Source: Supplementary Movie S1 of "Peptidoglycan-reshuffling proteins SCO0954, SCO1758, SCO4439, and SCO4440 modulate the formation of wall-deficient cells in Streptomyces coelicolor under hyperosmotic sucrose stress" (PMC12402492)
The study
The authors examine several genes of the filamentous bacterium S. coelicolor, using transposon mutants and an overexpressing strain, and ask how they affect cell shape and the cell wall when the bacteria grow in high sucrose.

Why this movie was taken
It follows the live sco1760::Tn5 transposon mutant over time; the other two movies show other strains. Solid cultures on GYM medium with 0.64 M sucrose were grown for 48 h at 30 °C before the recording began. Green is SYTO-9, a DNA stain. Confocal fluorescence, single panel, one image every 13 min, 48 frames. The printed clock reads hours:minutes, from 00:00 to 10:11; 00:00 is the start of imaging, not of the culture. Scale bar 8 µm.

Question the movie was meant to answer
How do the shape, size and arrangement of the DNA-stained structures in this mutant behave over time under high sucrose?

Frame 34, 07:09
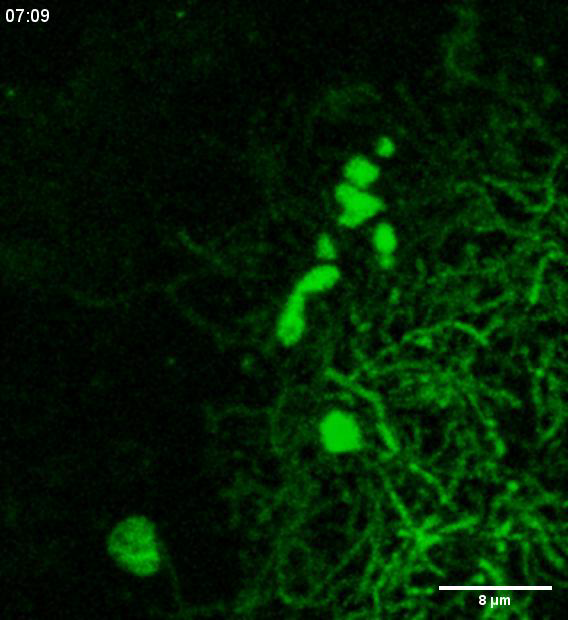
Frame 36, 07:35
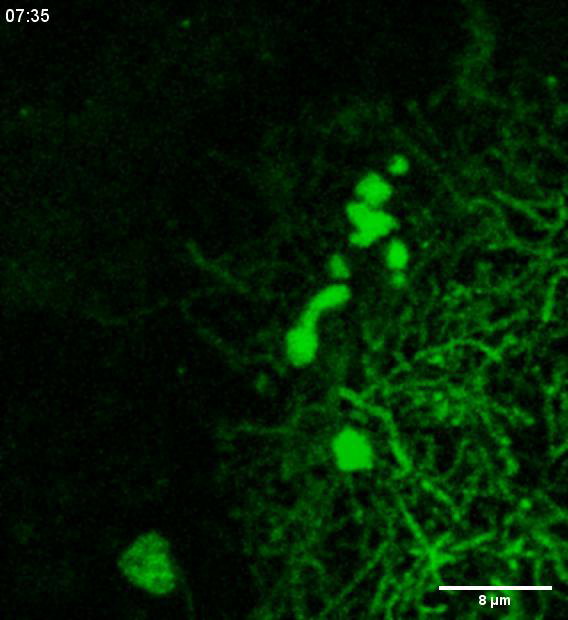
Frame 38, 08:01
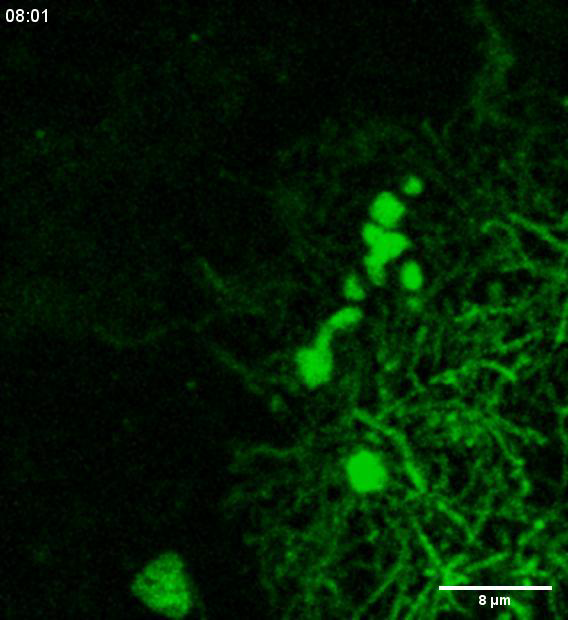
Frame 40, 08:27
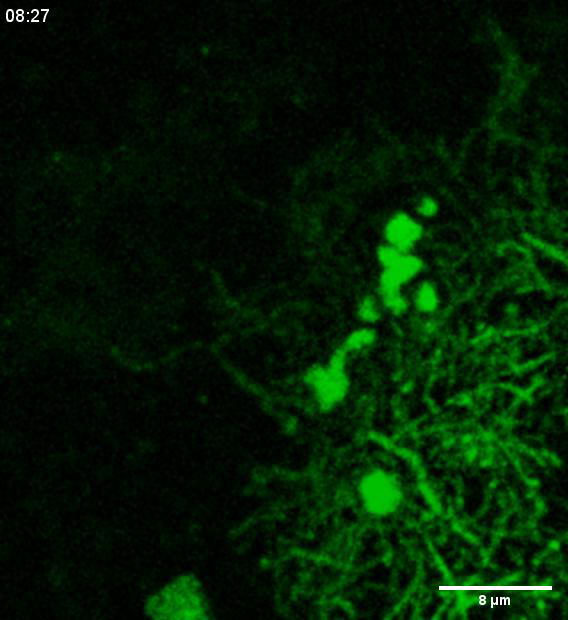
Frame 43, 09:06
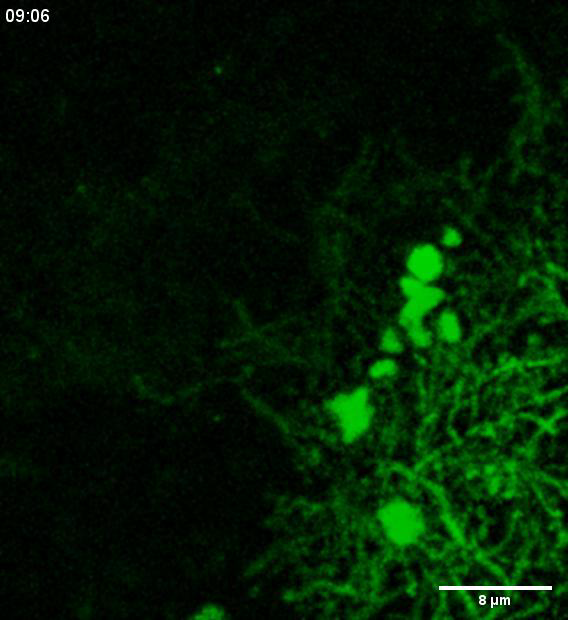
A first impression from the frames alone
Connection thins, disappears from the DNA signal, then returns along the same line. Seen: the two-armed cell becomes one bent dumbbell between 06:56 and 07:09. Its stalk thins through 08:27 and is interrupted from 08:40 to about 09:19. At 09:32-09:45 the head extends an arm back along the old line, and contact holds to 10:11. Established: L-forms of other bacteria can stay joined by thin membrane tubes. Inference: a DNA-free tether may have persisted and refilled, which would make apparent division reversible. Re-fusion of two wall-deficient cells, or mere contact, are the alternatives. Reversible scission or fusion would matter because it mixes genomes.

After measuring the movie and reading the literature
An apparently divided bacterium touches its bud again
In one cell that the paper presents as having separated in two, the DNA-stained gap lasts only about 50 to 65 minutes before the larger part pushes back along the same line and meets the smaller one, and the movie cannot say whether the two become one again or only touch.

First, what could not be tested: this movie has one optical plane and no membrane channel, so it cannot show whether the two parts share one envelope. A control I ran also went against the stronger reading: two abutting cells in the same row are joined by stain as bright, relative to their peaks, as the rejoined pair (0.60-0.82 against 0.53-0.88).

What is seen, in one cell of one movie, is clear. A swollen, many-armed cell in the sco1760::Tn5 mutant becomes a dumbbell at 07:09. Its neck thins to 0.55 µm by 08:27, and at 08:40 a gap of 0.9 µm appears, as dark as the space between separate neighbours. Both ends and a neighbour keep their sharpness and brightness, so the whole field did not lose focus. The gap lasts four or five frames, depending on threshold. The smaller part's edge stays still while the larger part's edge advances. At 09:32-09:45 they meet, and the join widens to 1.56 µm by 10:11. A scan found this one event in 44 pairs here and none in 634 and 601 pairs in the other two movies, a weak negative in strains reported not to divide.

The cause is open. Renewed contact or overlap is the most likely single explanation (40%): the larger part keeps moving its arms, the parts never went far apart, and other neighbours also converge. A surviving thread that refilled (35%) fits the same line and the widening neck, but no thread was detected. Scission and fusion (15%) and a neck that left focus (10%) remain possible. Genome mixing was not tested.

For the paper, the point is narrow. Figure 5a uses this very cell, ends in the gap phase at 240 minutes, and the text says the chromosomes appear to be in two independent cells. The later frames show the two parts at least touching again, which the passages read do not mention. This does not disprove division, since two divided cells may touch, but the stain gap in this one cell does not by itself establish a completed division.

The nearest known paper says that L-form blebs and tubes can retract and re-fuse with the parent, making division hard to define. A later study of S. coelicolor saw transient membranous connections between dividing L-forms. What is left as new is one possible example in this species. A membrane dye with z-stacks each minute, and photobleaching across the join, would decide it.

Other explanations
1. Never fully separated, a thin membrane connection refilled (about 35%). For: same line and partner, closing from one side, widening neck; membrane connections are published in Listeria and S. coelicolor L-forms. Against: gap saddle 42 in f41 beside 40 for the smaller part and its neighbour, so no tether signal was detected; SYTO-9 also stains RNA (established knowledge), so a surviving tube held little cytoplasm.
2. True scission, then membrane fusion (about 15%). For: dark gap then widening neck. Against: closed membranes and mixing were not tested; brightness does not separate it from contact.
3. The neck alone bent out of focus and returned (about 10%). Against: both ends stayed sharp and bright and the gap closed from one side. Not excluded without a z-stack.
4. Noise, drift, bleaching or repeated frames: below 1%.

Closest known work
Nearest: PMC7434903 (opened), a B. subtilis L-form study: division is hard to define 'because cells can form blebs or tubes that can retract and re-fuse with the parent cell', citing earlier B. subtilis and Listeria work; fine tubes refill with cytoplasm and DNA. Same: apparent separation that reverses. Different: species and membrane evidence. Left as new: one possible example in S. coelicolor, in the cell used in Fig. 5a.
PMC13238533 (opened): S. coelicolor in high sucrose with a membrane dye; moving, deforming, dividing L-forms (3 of 137 cells) with transient membranous connections. Rejoining not reported in passages read.
PMC5123018 (opened): Listeria L-forms linked by tubes with cytoplasmic continuity.
PMC3603455 (opened): spontaneous L-form fusion, cited as unpublished.
PMC9430406 (opened): induced fusion of Kitasatospora L-forms.
PMC6279842 (opened): actinomycete S-cells and L-forms; no rejoining in passages read.
PMC4244569 (opened): no passage on re-fusion or retraction found.

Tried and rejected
Global focus jump, bleaching, repeated frames and drift as causes of the gap.
Rejected as proof of continuity: the bright join, because an abutting pair reaches the same relative brightness. That control is usable only to f41; from f42 the two peaks fell 1.13 µm apart, apparently inside one cell, and the values near 1.0 were discarded.
My first draft argued that general crowding was excluded because one neighbour stayed apart; another pair rose from 0.19 to 0.57, so that argument is withdrawn.
First scan gave no output; the second found no tracks in the main movie because drift was misread as 0.2 px; the third, corrected, found the event.
Total stain could not test exchange: 284k to 317k in f35-44 against 320k to 345k in f45-48, with the display plateau and mycelium entering the area.

